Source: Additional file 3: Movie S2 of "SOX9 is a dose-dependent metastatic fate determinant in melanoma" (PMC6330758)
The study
The authors change the levels of the transcription factors SOX10 and SOX9 and of the scaffolding protein NEDD9 in human melanoma cells, and test effects on growth, invasion, migration and lung metastasis.

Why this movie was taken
It is one of five wound-healing movies, one per treatment (scrambled shRNA control, SOX10 knockdown, NEDD9 knockdown, and SOX10 knockdown plus SOX9 or NEDD9 overexpression). This one shows SOX10 knockdown by lentiviral shRNA in human A375 cells (also called A375M in the paper). Red is Lifeact-mCherry, which labels the actin cytoskeleton. A gap of about 1 mm was scratched in a nearly confluent layer with a pipette tip; the dark area at left is presumably the gap. Single panel, widefield, 10X objective stated, one frame every 5 min for 7.5 h, 37 °C. No clock is printed. The scale bar is unlabelled; the matching figure gives 50 µm, probably the same here.

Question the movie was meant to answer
What shape do melanoma cells with reduced SOX10 have, and how, if at all, do they move near the wound?

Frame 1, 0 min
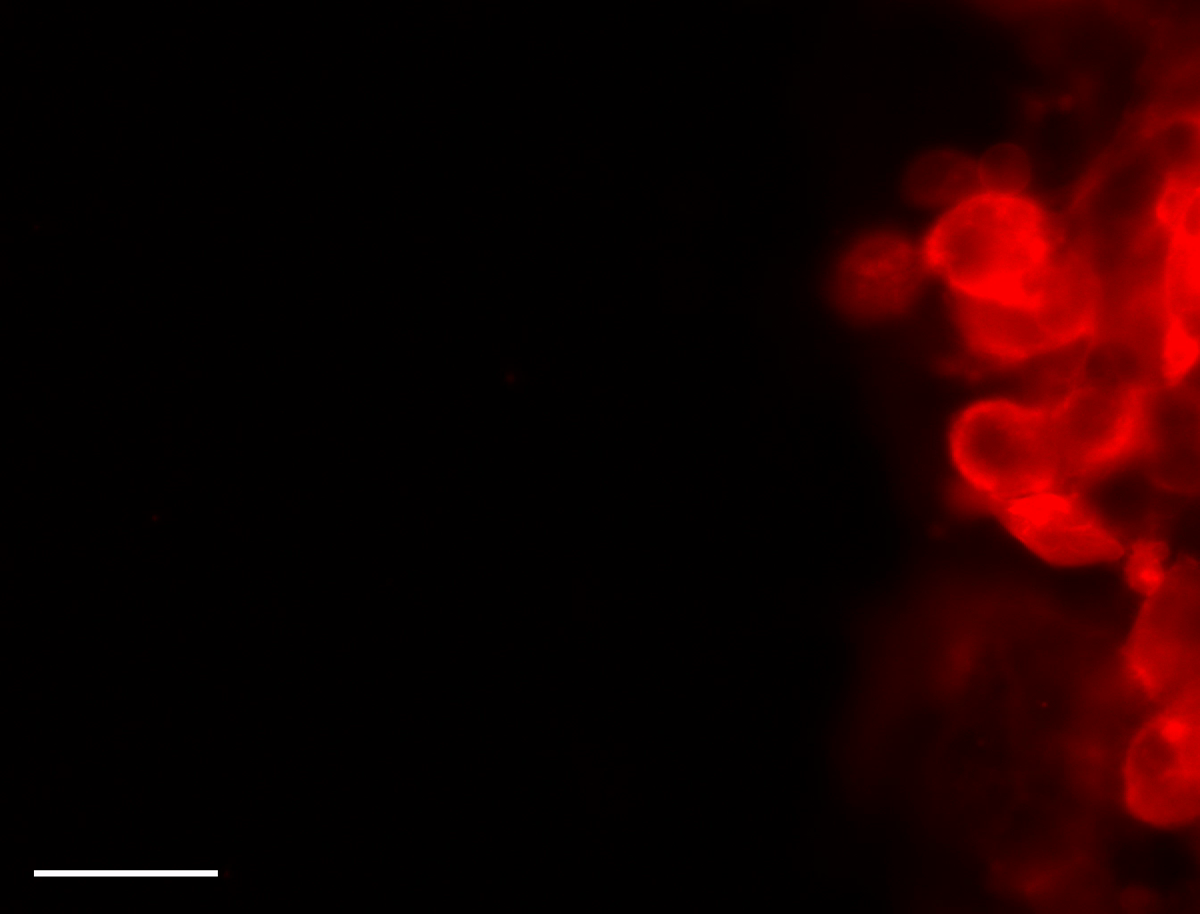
These human melanoma cells border a scratch, and their actin machinery will decide whether they enter it. Lifeact-mCherry binds filamentous actin, so it reports the cortex beneath the membrane, contractile bundles and any protrusions. In migrating cells generally, Arp2/3-branched actin pushes out a lamellipodium, focal adhesions grip the substrate, and myosin II pulls the rear forward; losing neighbours on one side frees an edge to protrude. SOX10 is a neural-crest transcription factor that maintains melanoma identity and growth, and NEDD9 is an adhesion scaffold that feeds, with DOCK3, into Rac signalling (PMC2941746). The experiment asks what knocking down SOX10 does to cell shape and movement.

At the start, the bright margin cells are mostly compact and rounded, roughly 25–35 µm across if the bar is 50 µm. Their Lifeact signal forms a cortical rim around a dimmer interior, and none of them extends a clear broad lamellipodium. One cell below the rounded pair is more angular and tapered, so some retain polarity or attachment. Farther down, a dim, blurred sheet reaches beyond the bright cells into the gap, probably flatter cells below the focal plane, so the sharp cells may not represent the whole margin. Fainter spheres at the edge are probably loosely attached cells or large blebs above the focal plane. Rounding fits weak adhesion or high cortical tension, perhaps from SOX10 loss, but recent scraping, crowding or cell stress could also produce it. One frame cannot show motility.

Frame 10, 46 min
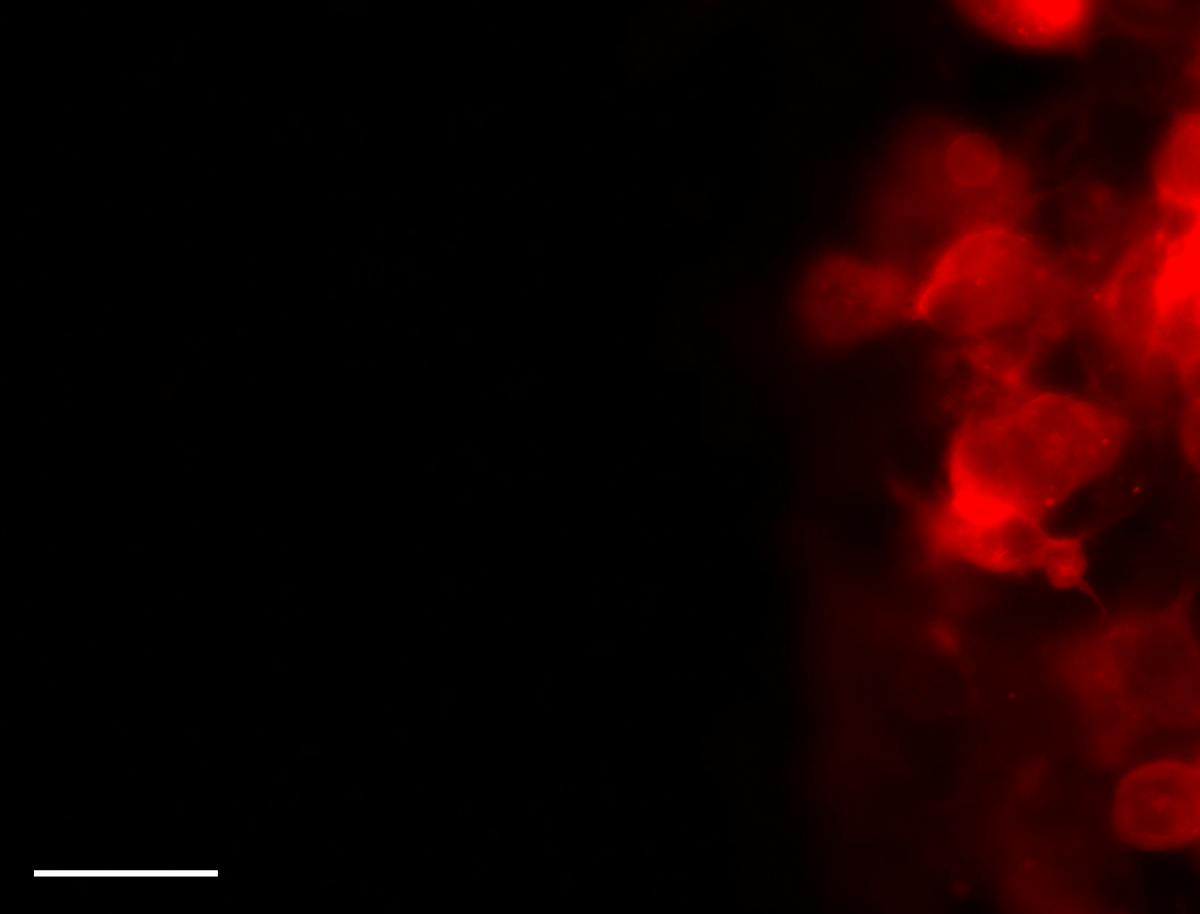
The bright margin cells are remodelling their cortex and shuffling past one another, while the faint sheet beneath them makes the only broad advance. The tapered cell slides beneath the neighbouring pair toward the gap, and the small rounded body at its rear follows, both by roughly 20 µm if the bar is 50 µm. By 40–46 min thin actin-rich spikes point from this cell toward the wound, and a fine tether trails behind the small body, probably a retraction fibre left where adhesions held. Actin assembly and traction therefore persist after SOX10 knockdown, at least in this cell.

The pair above stays compact and its wound-facing edge gains almost no ground. Its bright rims soften, perhaps from cortical relaxation, though focus shift or bleaching could contribute. The outermost sphere persists and stays joined by a neck; blebs usually retract over 1–2 min (PMC4632591), so a loosely tethered cell or large fragment is now likelier.

The dim sheet's edge gains about 15 µm, roughly 0.3 µm/min, as attached spreading cells might, though it is too blurred to show whether a lamellipodium leads it. None of the bright cells forms one.

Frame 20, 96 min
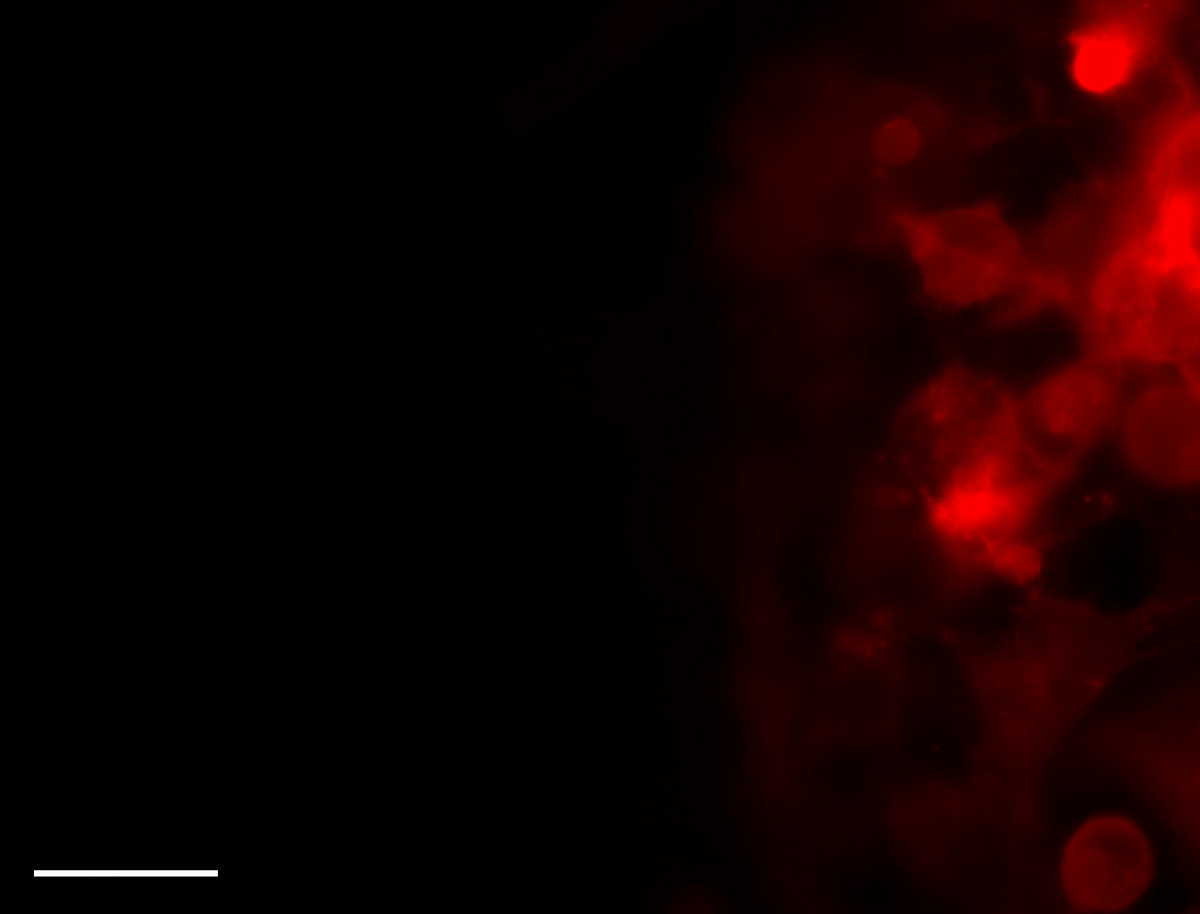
The margin is loosening as cells part, flatten and creep outward individually. The outermost sphere's neck thins by 61 min; the sphere moves outward, blurs and is lost by 96 min. A loosely held cell or fragment that detached or left focus fits, although spreading cannot be excluded. The cell it was joined to turns from rounded to angular, with actin-rich corners, suggesting new adhesions under tension, but gains little ground.

Below it, the compact pair loosens into two bodies, and the wound-side one extends a rounded, actin-poor edge about 15 µm into the gap. The bright actin focus beneath stays put while the small rear body pulls in and its tether disappears, consistent with myosin-driven retraction. Farther down, one cell flattens while another stays round yet shifts about 20 µm.

The dimmer sheet also creeps roughly 20 µm outward, at about 0.4 µm/min, and a small sphere moves with it, so some of the rounded bodies may be riding on flat cells rather than crawling. SOX10 loss has not abolished motility here; without the control, its effect on speed remains unknown.

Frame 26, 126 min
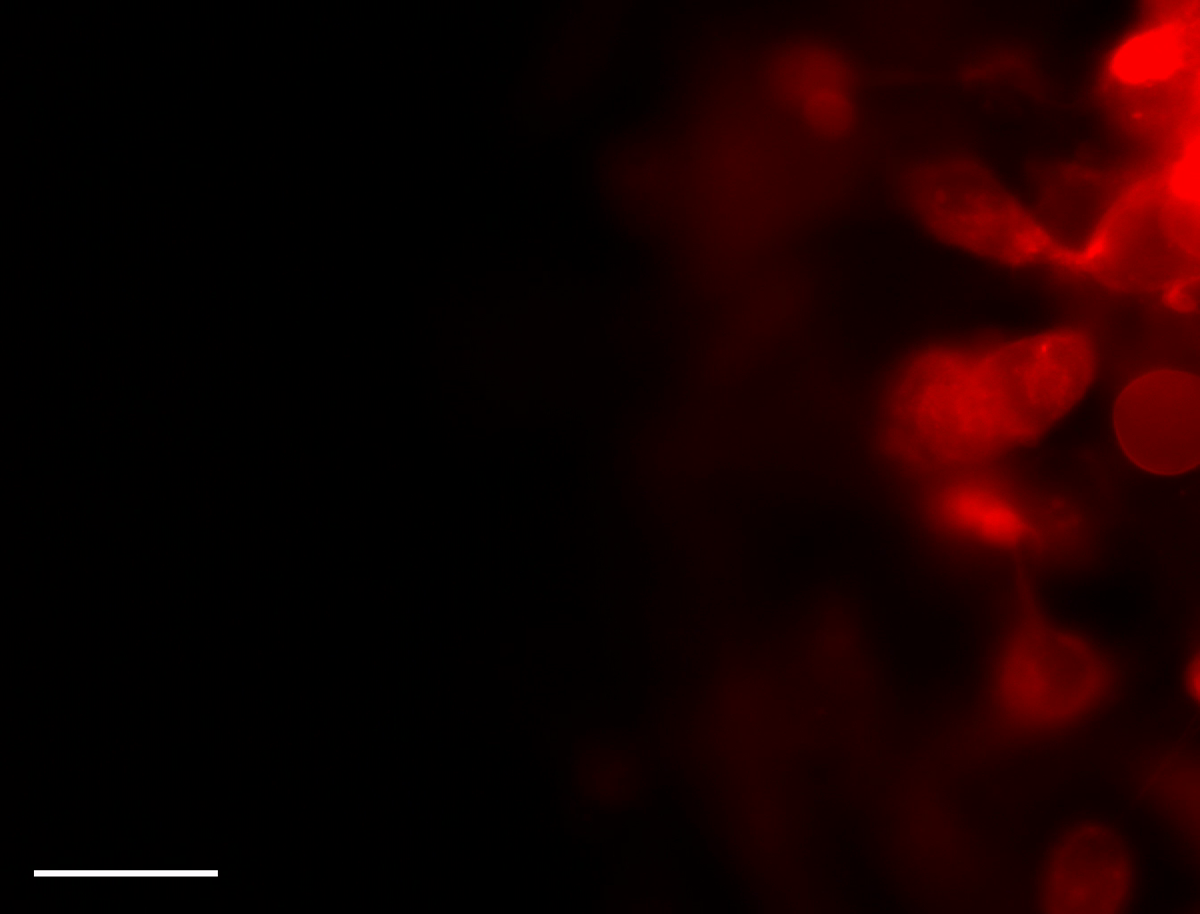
The margin cells are pulling apart under tension, held by narrow actin-rich links. The angular cell loses its corners by 111 min, probably as adhesions release, and becomes a teardrop tethered to its inward neighbour. From 116 min actin concentrates at this link, which draws the neighbour's edge to a point, so the contact probably bears contractile load. Its body shifts along the margin but gains little ground, as expected if the rear has not let go.

In the pair below, the inner cell touches that same neighbour, then separates by 126 min, while the outer cell's blurred spread contracts and parts from the bright actin focus. Farther down, the flat cell becomes a compact body on a thin thread within about 10 min, suggesting rapid retraction, although a focus shift may hide remaining spread areas.

The dim margin advances roughly 25 µm. A faint round body below travels about 40 µm, fast enough that loose drifting rivals amoeboid crawling.

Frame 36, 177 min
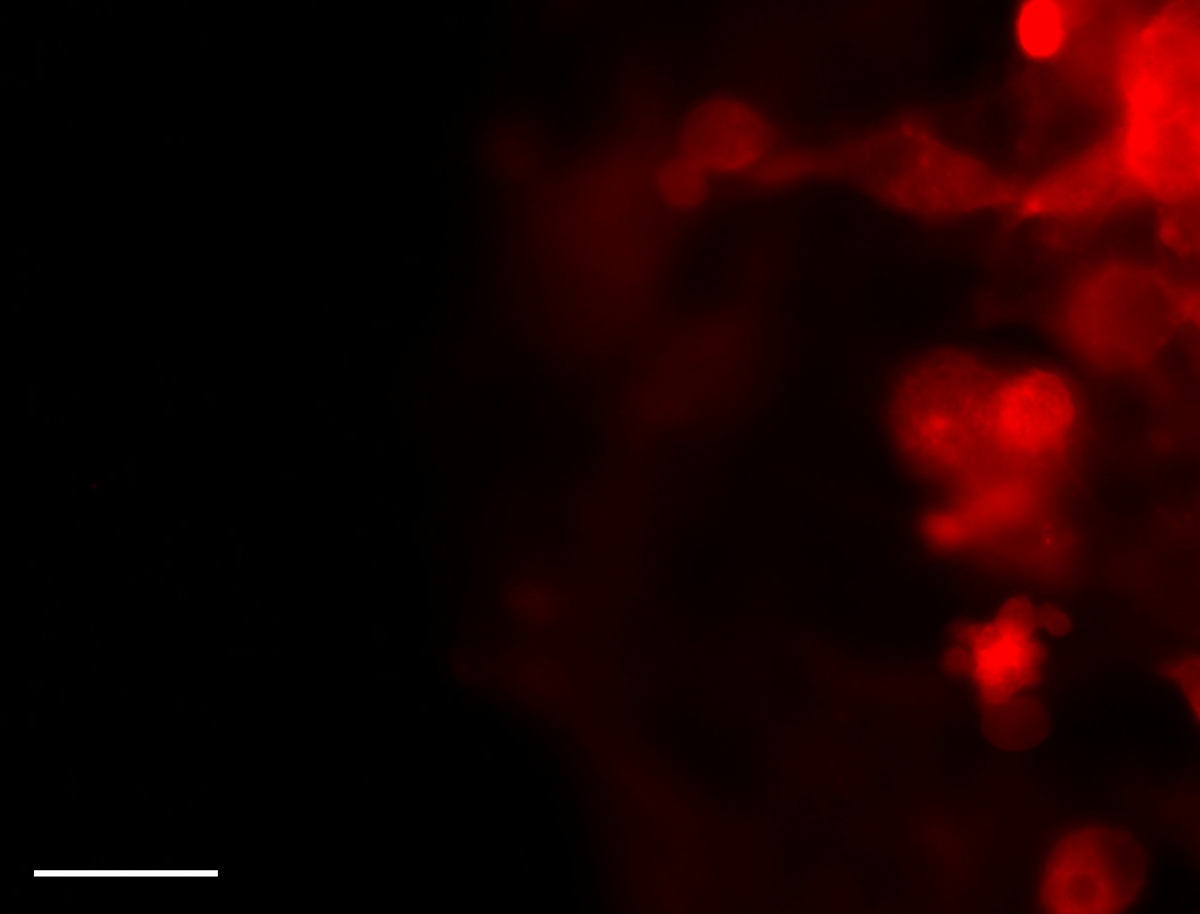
The margin cells now diverge: some crawl into the gap, some round up in place, and one appears to be collapsing. The cell below the bright actin focus loses its thread by about 142 min, supporting real retraction over a focus shift. It sprouts knobs by 162 min and ends as a condensed actin-rich core roughly 20 µm across, with several rounded blebs. Apoptosis fits, since caspase-cleaved ROCK1 drives actomyosin contraction and blebbing in dying cells (PMC11139034), but blebbing after detachment could look similar.

The teardrop cell instead becomes a spindle. While still linked to its inward neighbour, it sends a process toward the wound that reaches the two-lobed body by 177 min, and the link itself shifts roughly 18 µm gapward. The rear contact therefore follows rather than anchoring it.

The middle pair rounds up without advancing, while the smooth sphere slides past it. The dim sheet gains roughly 30–40 µm, faster than before. The faint lower body, which had been running mainly along the margin at about 1.5 µm/min, slows and nearly stops by 167–177 min where it meets the sheet's pointed edge. A loose body catching on an attached cell fits this, though a crawling cell that adhered cannot be excluded.

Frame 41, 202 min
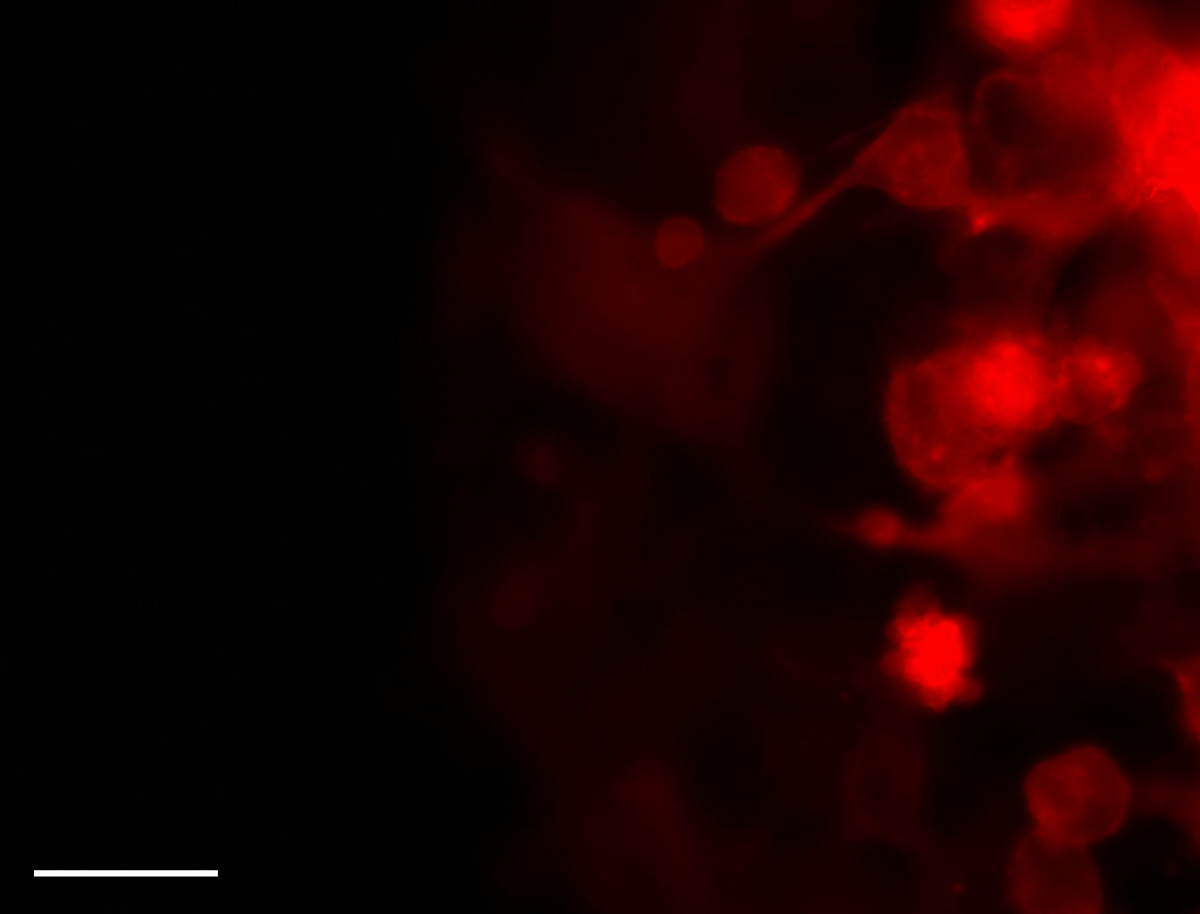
The margin cells are probing the gap with narrow processes while their bodies lag behind. The spindle cell's leading process thins and straightens into a taut strand, while its body draws up into a rounded triangle, as pulling on a distant adhesion would do. That strand now passes the two-lobed body, which has split into separate spheres, and fades into the dim margin, so its earlier "reach" was probably overlap rather than attachment. The bright rear contact shifts another 13 µm or so gapward, its neighbour stretching behind.

Below the middle pair, the long-stationary actin focus moves out about 18 µm on a stalk with a fine tip, suggesting polarised protrusion without a broad lamellipodium.

The blebbing cell loses its large blebs by 187 min, becoming a knobbly, actin-dense mass displaced about 20 µm gapward. Apoptosis remains plausible, but bleb retraction and displacement keep amoeboid contraction or drifting possible. A second knobbly body appears behind the pair from 192 min. The dim margin barely advances.

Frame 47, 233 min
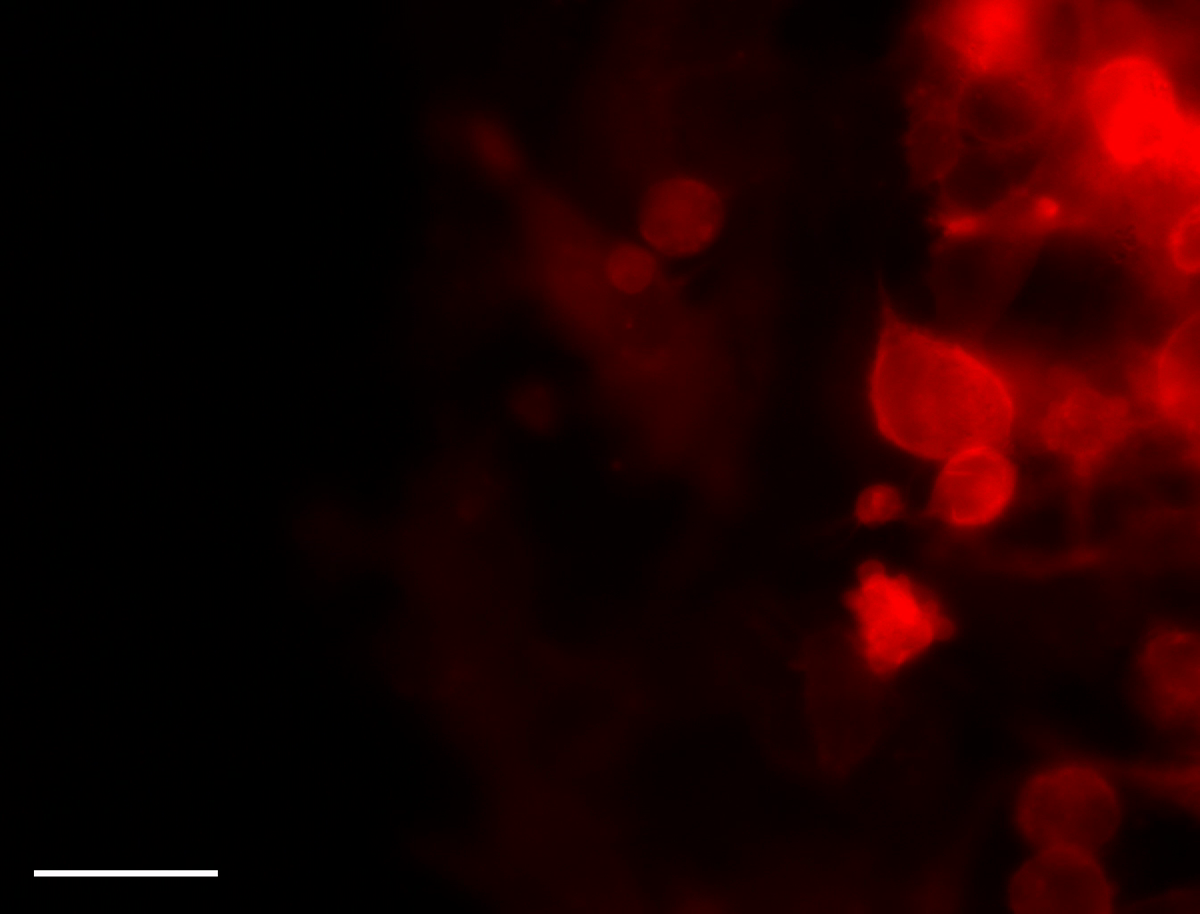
The margin cells are failing to turn narrow protrusions into forward movement. The spindle cell's strand thins from 207 min, breaks into faint segments by 228 min and is gone by 233 min, while the body shrinks and roughens without advancing; adhesion failure or breakage fits, though refocusing may hide part of it. The lower stalk also goes by 217–222 min, leaving its actin-rich knob behind and its cell round, with a bright cortex and internal bundles. This weakens my reading of it as productive polarised protrusion.

The middle cell emerges from beneath a blurred neighbour, then between 222 and 233 min sharpens into a teardrop, its fine tip pointing along the margin rather than into the gap. Rounding is therefore reversible in this cell.

The knobbly cell keeps reshaping its lobes and shifts about 14 µm, arguing against a finished corpse; a faint flat cell beneath it may be carrying it.

The dim lower cells move furthest, advancing roughly 15–20 µm and sending a faint process farther into the gap.

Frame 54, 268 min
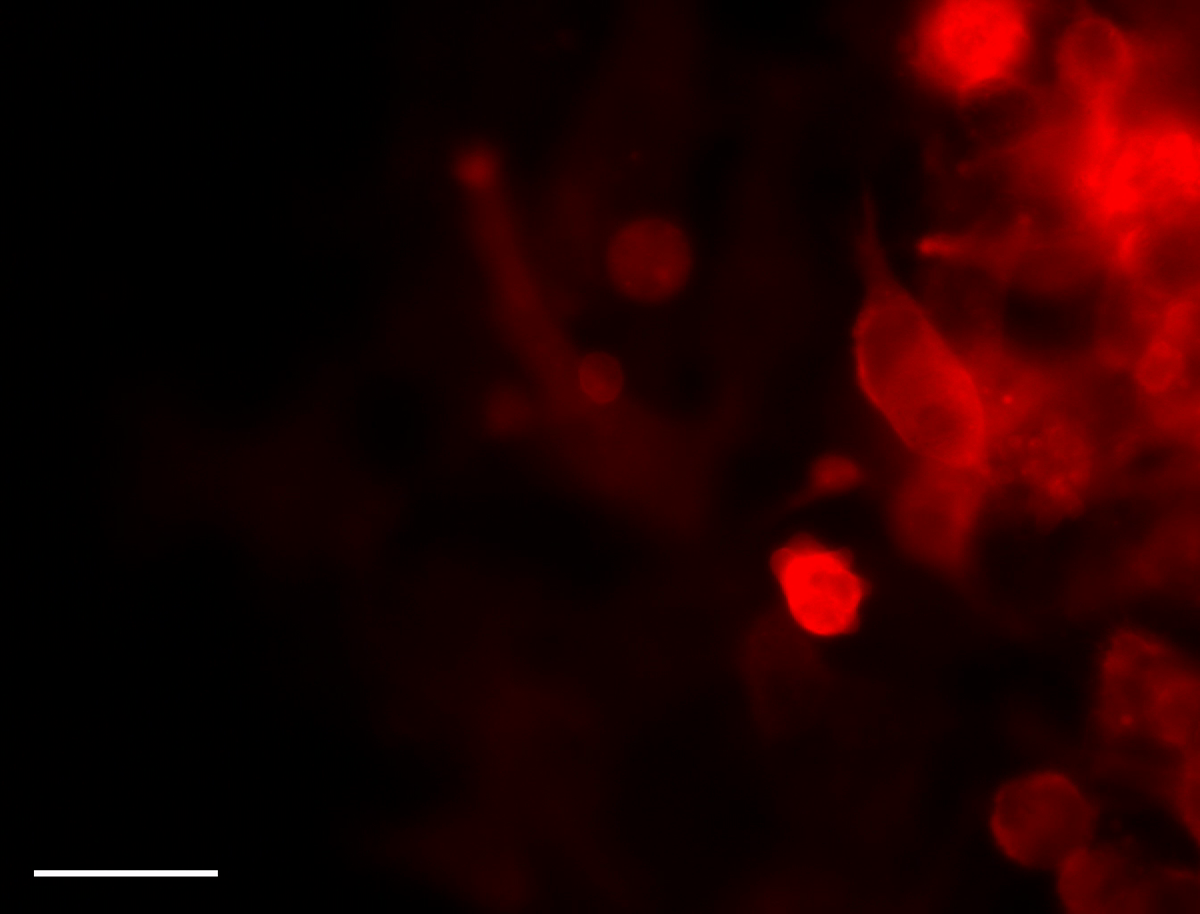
Cells that had rounded up are now re-adhering and elongating, while a faint cell ahead of them makes the fastest sustained advance so far. The round cell with the bright cortex loses its rim between 238 and 253 min and flattens into a dim, angular shape, as expected if cortical tension relaxes and new adhesions spread it. With the teardrop, that makes two cells whose rounding proved reversible. The teardrop's process lengthens by roughly 20–25 µm, again along the margin, and its body becomes a spindle by 268 min but gains little ground.

The knobbly cell tightens into a smoother, actin-dense body with fewer blebs and shifts about 20 µm gapward. The flat cell beneath moves similarly, which strengthens the carrying idea.

In the dim margin, one cell narrows behind its actin-rich tip. Farther down, a faint, broad edge advances about 45–50 µm, at roughly 1.4 µm/min, while a dark space opens behind it. This looks like sheet-like protrusion by a flat cell below the focal plane, a mode of advance the rounder, brighter cells have not shown.

